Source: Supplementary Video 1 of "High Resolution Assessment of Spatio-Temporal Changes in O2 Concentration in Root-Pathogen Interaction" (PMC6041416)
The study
The authors place a tomato seedling root (var. Marmande) and the wilt fungus Fusarium oxysporum f. sp. lycopersici (strain FGSC 9935) on an oxygen-sensing foil (planar optode) under 0.3% agar, and use oxygen maps to follow the metabolic activity of both.

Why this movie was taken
It shows the experiment with root and fungus together; which of the two runs is not stated. The root was laid against the 2 x 2 cm foil with the shoot outside the dish; a 6 mm mycelium plug was placed at the foil's upper right corner, opposite the shoot. Neither is labelled in the frames, and the movie's orientation is not stated. Single panel, false colour, % air saturation: black 0-13, blue-purple 13-26, red 26-39, orange 39-52, then yellows to white (104). Colour reports oxygen, not the organisms themselves. Black outside the foil is background. Images were recorded every 5 min; the movie covers 0 to 40 h in 60 frames, with no printed clock or scale bar.

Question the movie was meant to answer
How is oxygen distributed across the foil, and does this change over time when root and fungus are together?

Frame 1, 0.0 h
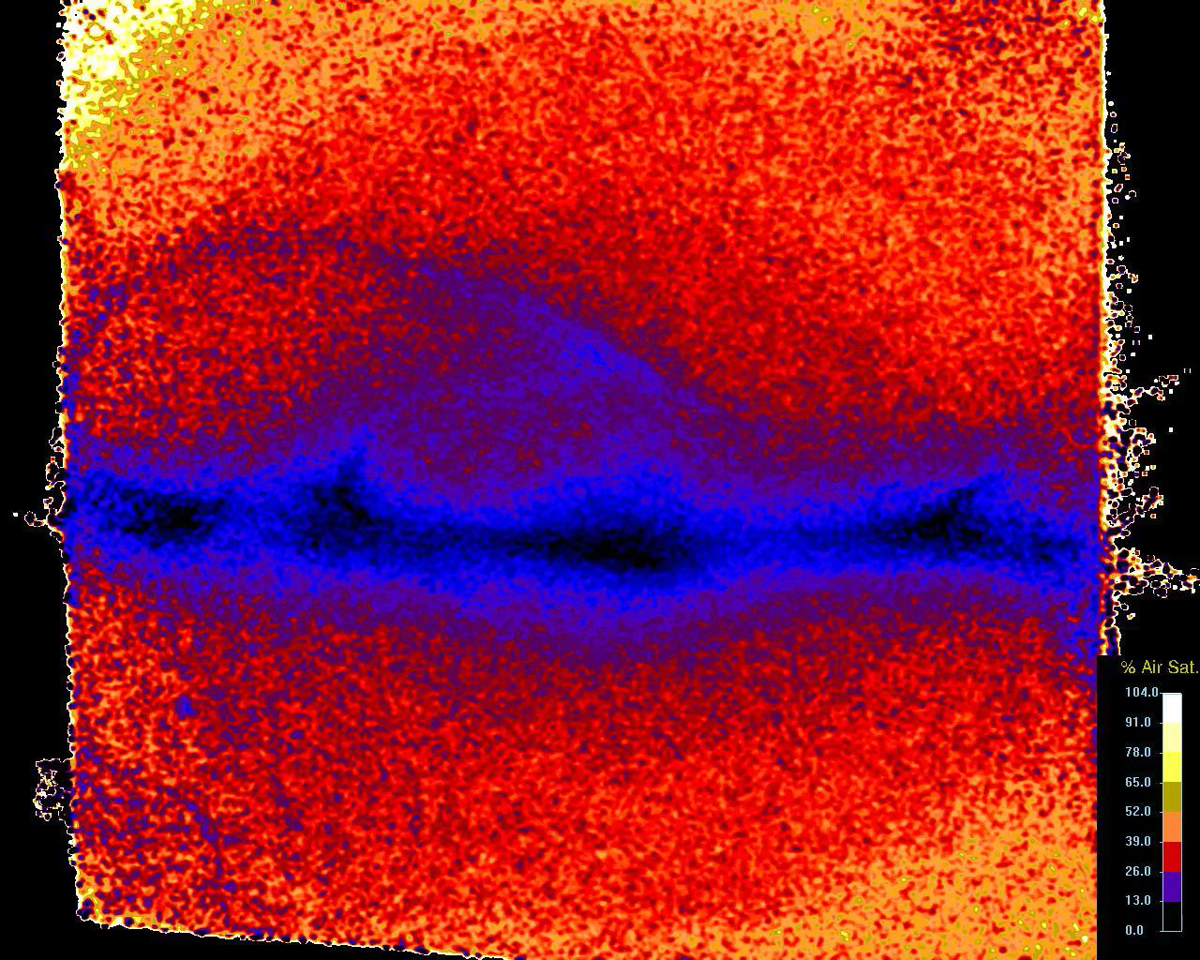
A tomato root and the wilt fungus Fusarium oxysporum share a thin layer of soft agar, and both respire. Their mitochondria pass electrons to oxygen through cytochrome c oxidase, whose affinity for oxygen is so high that uptake continues until very little is left. Oxygen is resupplied mainly by slow diffusion through the wet gel, so each point on the map is a balance between consumption and resupply, not a direct respiration rate. The experiment asks how that balance shifts as hyphae grow and perhaps meet the root.

The system already starts with steep gradients. A continuous band crossing the foil, most likely the main root, lies below about 26% air saturation, with cores under 13%, while the agar farther away holds roughly 26-52%. Depletion is uneven along the band. The deepest patches, two with short spurs, may mark emerging laterals, whose dividing cells respire strongly, or simply tighter contact with the foil. A fainter arc to one side is probably a lateral root, perhaps lying farther from the sensor.

The fungus cannot be identified with confidence. One corner away from the band is slightly depleted and could hold the plug, but no strong fungal sink is evident. One other corner approaches air saturation, suggesting easier resupply there.

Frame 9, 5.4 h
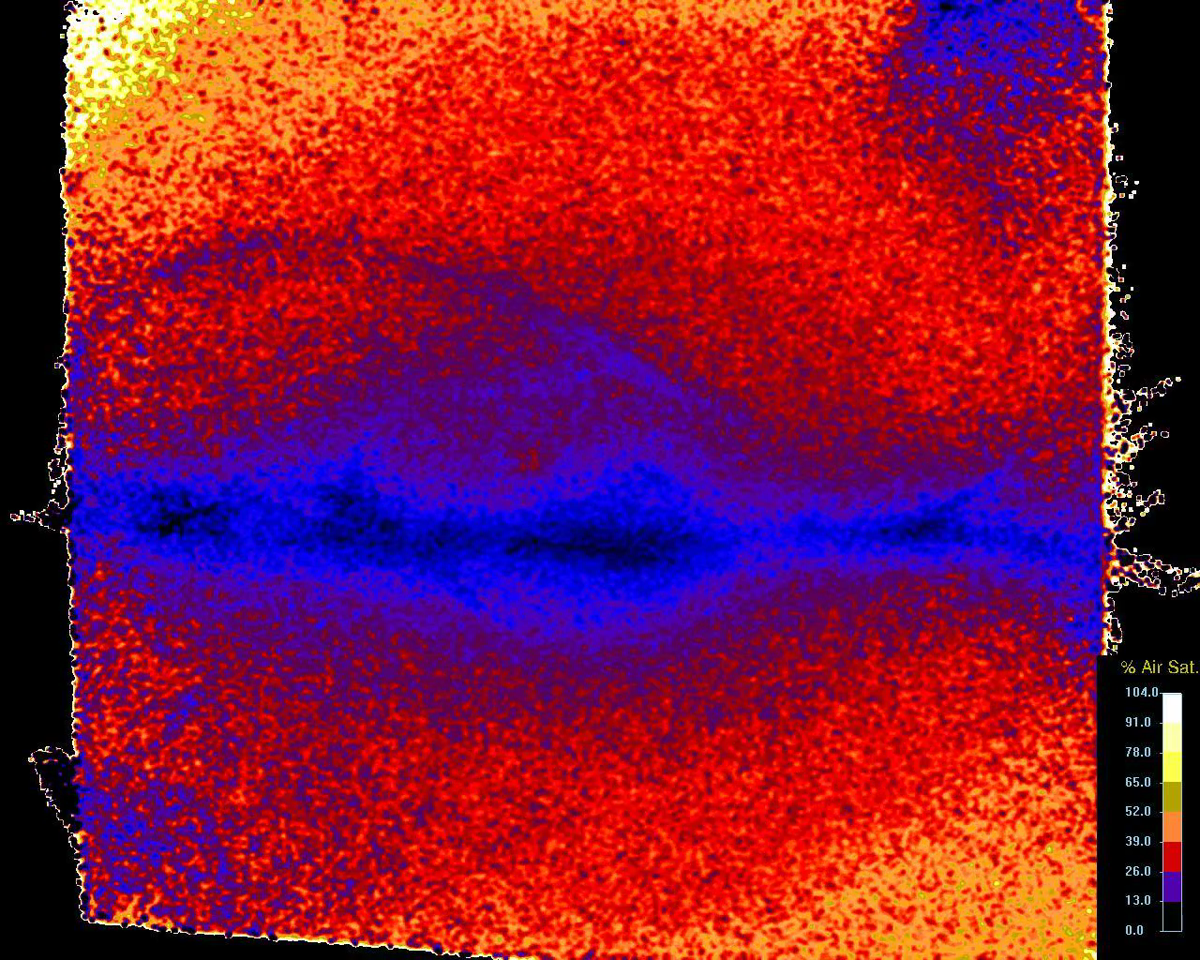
The fungus is probably now becoming a strong oxygen sink. The slightly depleted corner on the arc's side of the main root changes little for about 2 h, begins to fall at about 2.7-3.4 h and then drops quickly, so by 5.4 h much of it lies at 13-26% air saturation, with specks below 13%. Its sudden onset and its separation from the root by better-oxygenated agar favour a local source over a spreading root gradient, and support this as the plug site. Oxygen crosses a few millimetres of gel in roughly an hour or less, so the delay more likely reflects rising consumption, perhaps as cut hyphae recover and branch. The depletion front shows where oxygen is drawn down, not where hyphal tips are.

The diagonally opposite corner also declines, more gradually and without a clear source. The main root remains a strong sink but is already weakening: its low-oxygen cores shrink and its centre lies about 22 points below the agar a few millimetres away, against about 27 at the start, while its halo keeps a width near 7 mm. Locally lower uptake or changed foil contact could explain this. The two depleted zones remain separate, so nothing yet indicates contact.

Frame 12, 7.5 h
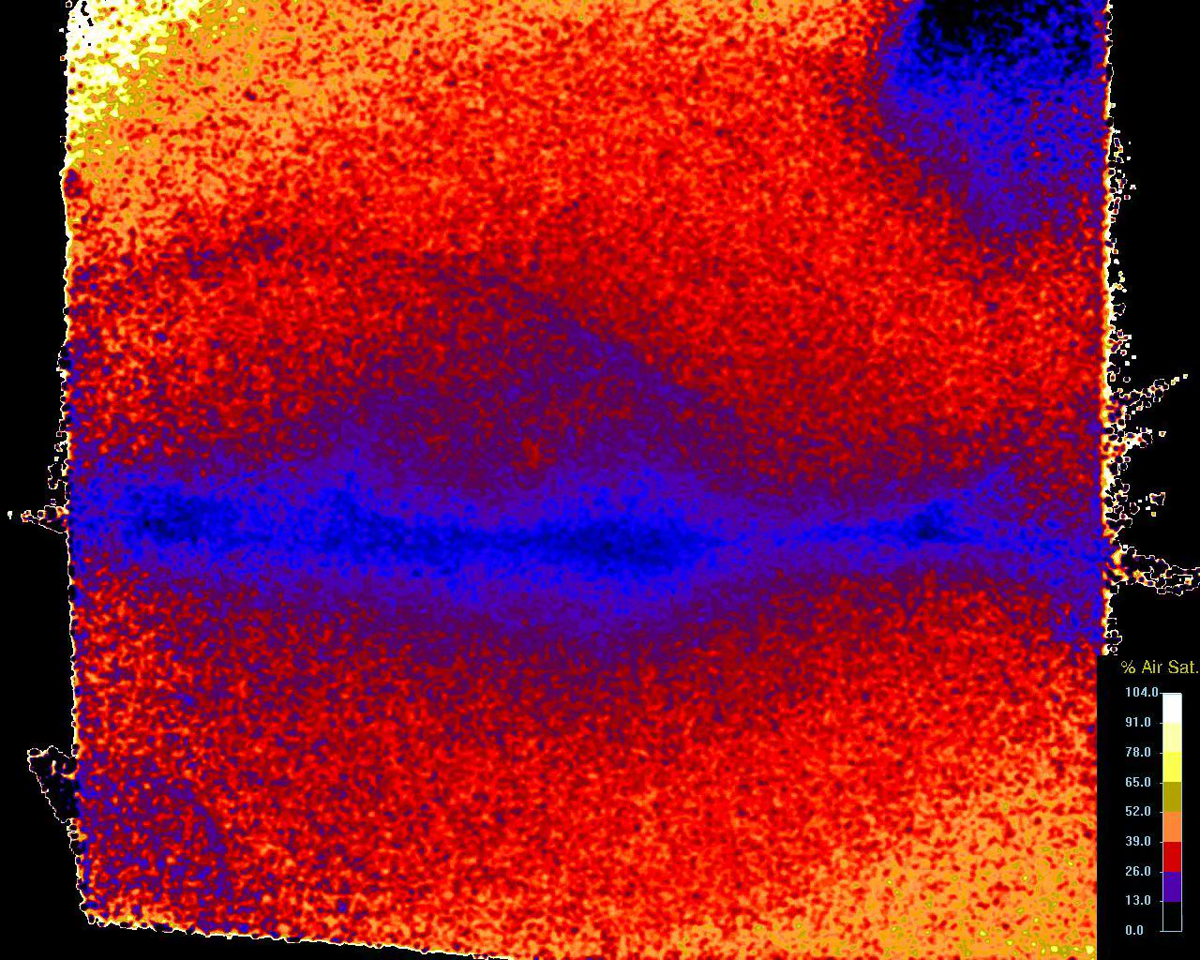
The probable fungal plug has become the strongest oxygen sink on the map, while the root's pull weakens. In the plug corner, scattered low-oxygen specks merge by 6.8 h into a continuous core below 13% air saturation, which keeps enlarging. The area below 26% roughly doubles in 2 h and its rootward edge moves about 2 mm, far faster than hyphae extend, but it mainly fills ground that was already faintly depleted. Hyphae already in place are therefore probably respiring more, rather than the colony advancing fast. As the core approaches anoxia, diffusion probably begins to limit uptake, and *Fusarium* there may shift partly to fermentation or nitrate respiration, which this sensor cannot show.

Along the main root, the darkest cores fade steadily and the halo toward the arc shrinks, while agar farther away holds its level. Opposite changes at plug and root argue against a uniform sensor or temperature drift. Lower root respiration, perhaps from reduced sugar supply from the shoot, could explain the recovery, as could easier resupply or changed foil contact. Better-oxygenated agar still separates the two sinks, so there is no sign that fungal contact causes it.

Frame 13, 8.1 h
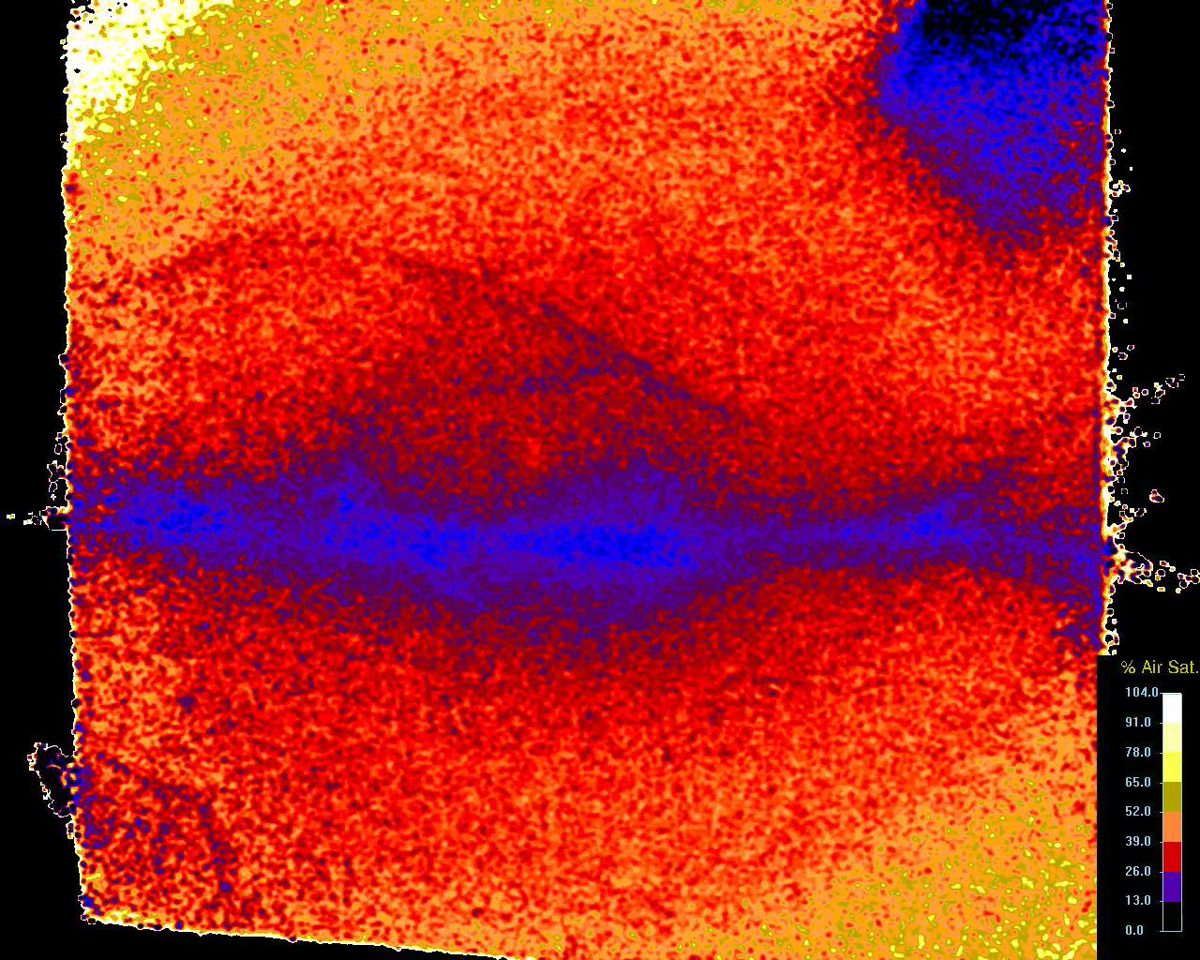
Oxygen jumps upward across nearly the whole gel at once, so something shared by the entire foil has changed. In about 40 minutes most of the map gains some 4-6 points of air saturation, and the best-oxygenated corner, roughly 9 mm from the root, gains even more. The main root's core shallows further within the 13-26% band, but only as much as the agar beside it: the root's centre stays about 20-22 points below its surroundings, so its own uptake has probably not changed. Diffusion would need several hours to carry a change in root uptake to the far corners. Easier resupply, a temperature change acting on respiration or on the sensor, or a shift in the reading itself are more likely.

The plug's core below 13% shrinks slightly as the shared rise offsets its own decline, and a nearly anoxic core has little room to follow. Its depleted zone nevertheless persists with a sharp border, consistent with strong continuing fungal uptake.

As the halo thins, the arc stands out as a narrow line of low oxygen, strengthening its reading as a lateral root with its own uptake. Plug and root zones remain separate.

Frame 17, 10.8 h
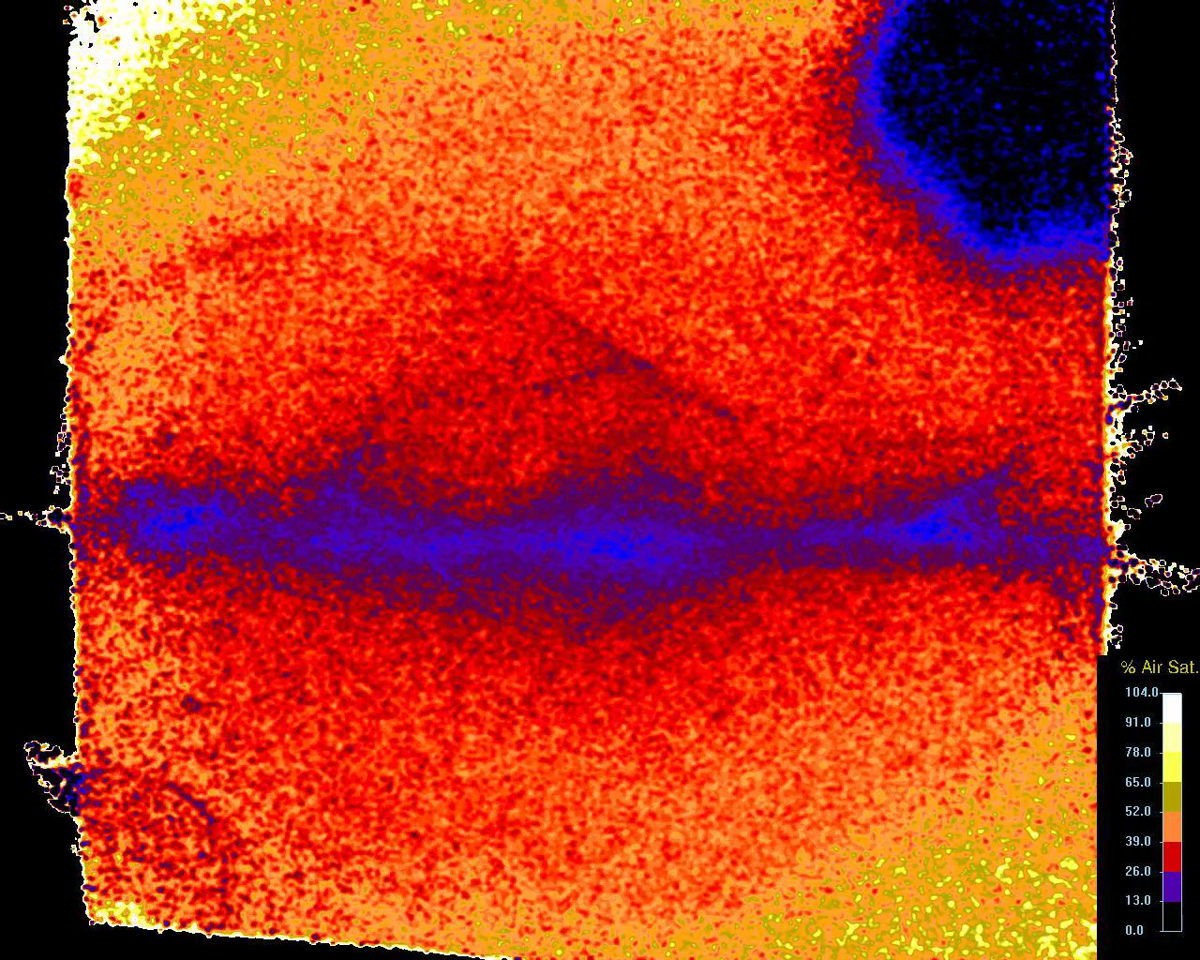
The fungal inoculum has gone from a partial sink to a nearly uniform, severely hypoxic domain. Oxygen below 13% air saturation spreads outward from its corner, fastest between 8.8 and 10.2 h, until it fills almost the whole depleted zone, then slows. The slight retreat of this core at 8.1 h was therefore temporary.

The core's edge moves roughly 3 mm toward the root in under 3 h, too fast for hyphal extension, while the outer limit shifts by less than 1 mm. Mycelium already in place, probably within the plug's footprint, is therefore likely respiring harder; the hypoxic domain, about 4-5 mm across, would fit a 6 mm plug cut off by the foil's edge. The rim between 13 and 26% is now only about half a millimetre wide, and its steep gradient drives oxygen inward, where hyphae near the edge probably consume most of it.

The main root remains a modest sink. Its central core is a little shallower only because oxygen rose by a similar amount in the surrounding agar, and the spur nearest the plug persists. The collapse of oxygen at the plug against this background makes drift or a general loss of resupply unlikely. Better-oxygenated agar still separates the organisms, so contact is not evident.

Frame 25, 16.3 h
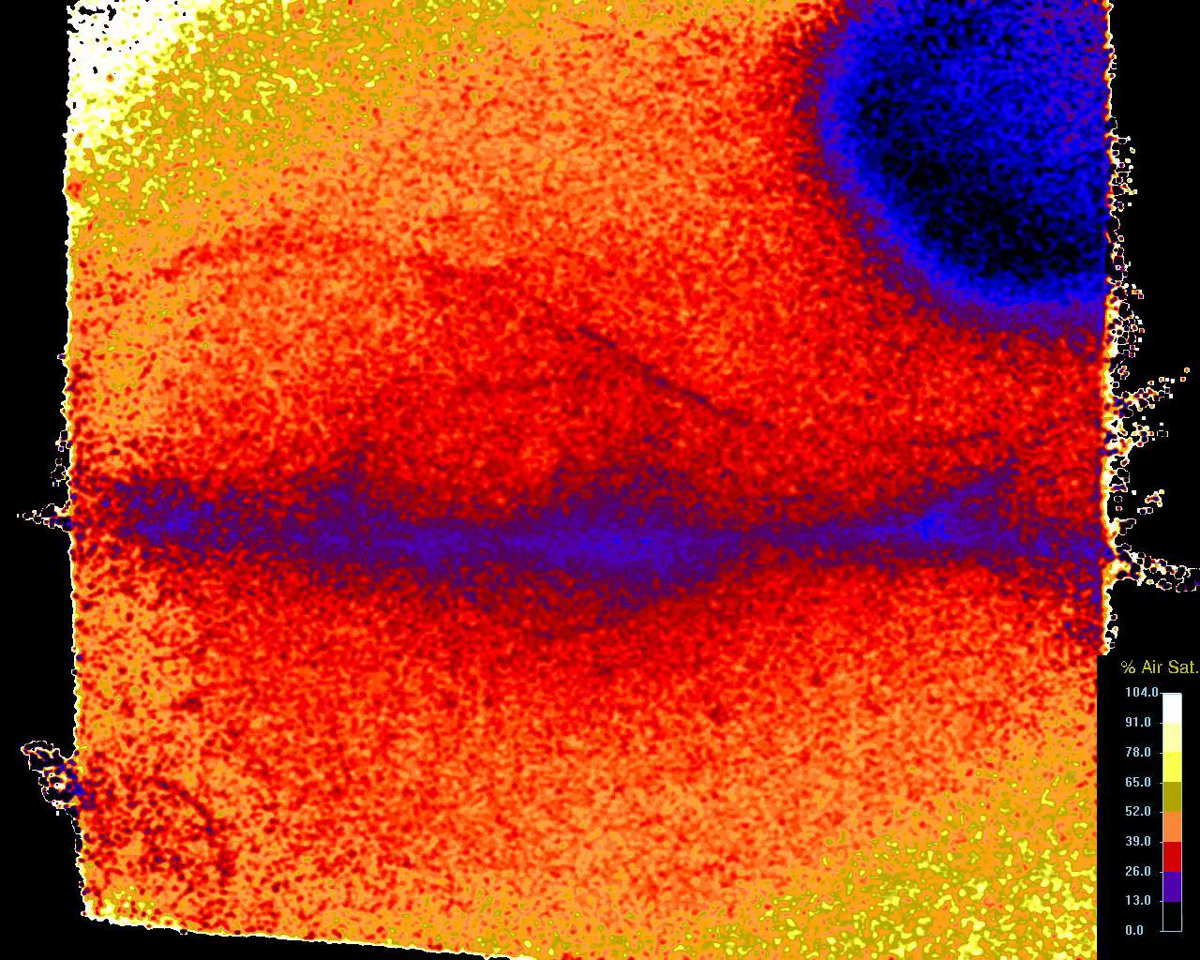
The fungus has probably begun advancing as a growing colony, while its older mycelium uses less oxygen. The outer limit of its depleted zone now moves steadily by about 1 mm in 5.5 h, at nearly the same pace toward the root and away along the other side. That pace, roughly 0.2 mm per hour, is plausible for *Fusarium* hyphal extension, though the edge still marks oxygen rather than tips. Its evenness suggests radial expansion, with no sign yet of attraction to the root.

Only after 14.2 h does oxygen rise behind this front. By 16.3 h much of the corner interior has returned to 13-26% air saturation, leaving the deepest hypoxia as a crescent facing the root. Young, active hyphae probably respire hardest there, while older mycelium may be slowing as nutrients run down; easier resupply at the foil's edge could also contribute. Opposite changes at front and interior argue against uniform drift.

The main root's uptake is probably steady: oxygen over it creeps up by about 2 points, but so does the agar around it, and the difference between them holds near 21-22 points in its central stretch. Agar above 26% still separates the organisms, but this gap is narrowing.

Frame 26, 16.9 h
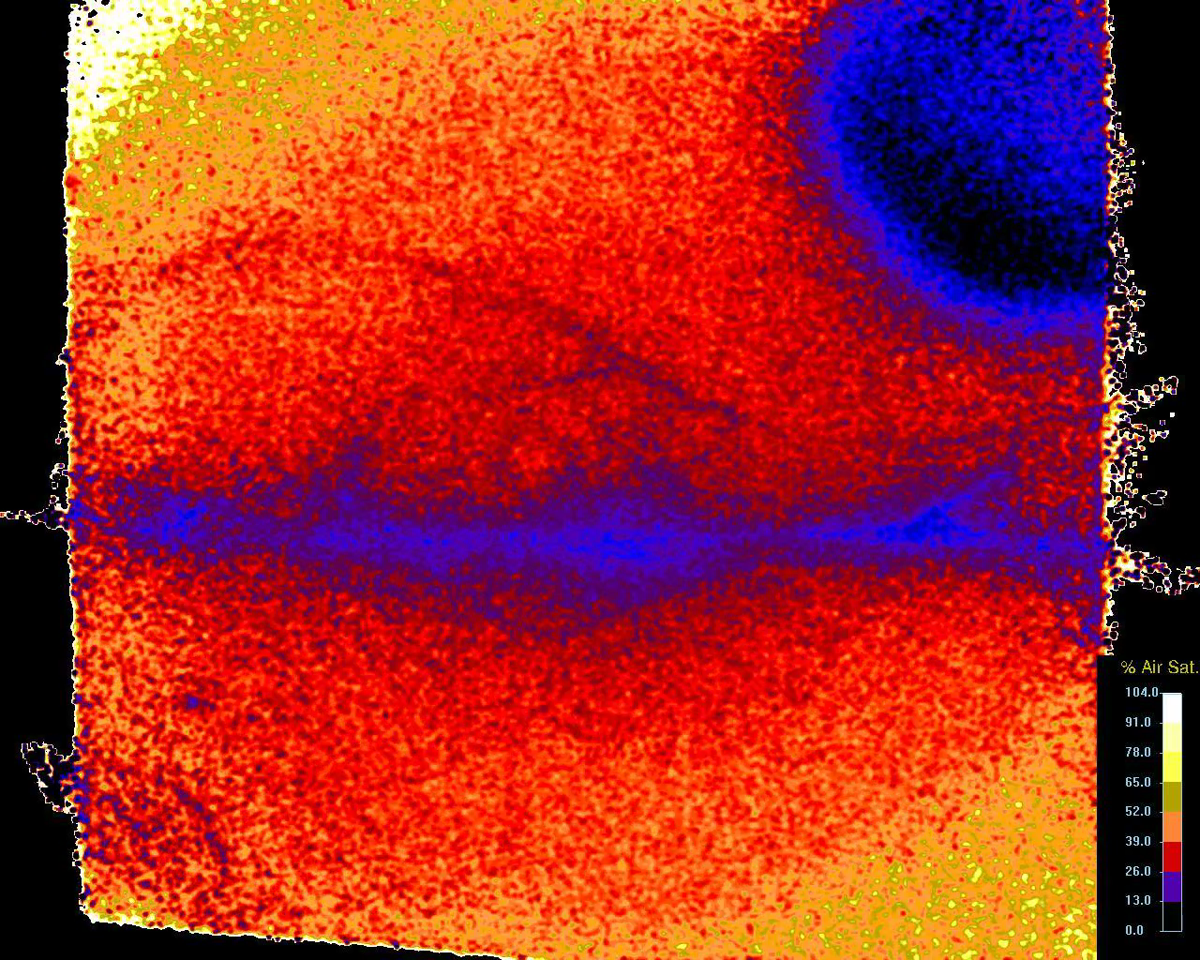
Oxygen falls across the whole gel at once, roughly mirroring the earlier abrupt rise, so the cause is again shared by the entire foil rather than a burst of root respiration. In about 40 minutes most of the map loses some 2-5 points of air saturation, including agar far from both organisms and the best-oxygenated corner, whose near-saturated area visibly shrinks. The main root's band deepens within the 13-26% range and crosses more of the agar below 26%, yet its centre does not deepen relative to its surroundings, remaining about 20 points lower. The root's uptake has therefore probably not risen in its central stretch.

Diffusion from the root could not reach the far corners so quickly. Warming, weaker resupply through the gel, or a change in the reading are more likely. The rise and this fall lie roughly 9 h apart, which might reflect a change in room temperature or lighting, but neither is given.

The fungal interior is the exception: its oldest part holds level or rises slightly while the agar around it falls, so mycelium there is probably still slowing. The hypoxic crescent keeps facing the root, with its edge advancing by only a few tenths of a millimetre. The gap narrows mainly because the agar between the sinks loses oxygen; overlapping gradients there would not require contact.

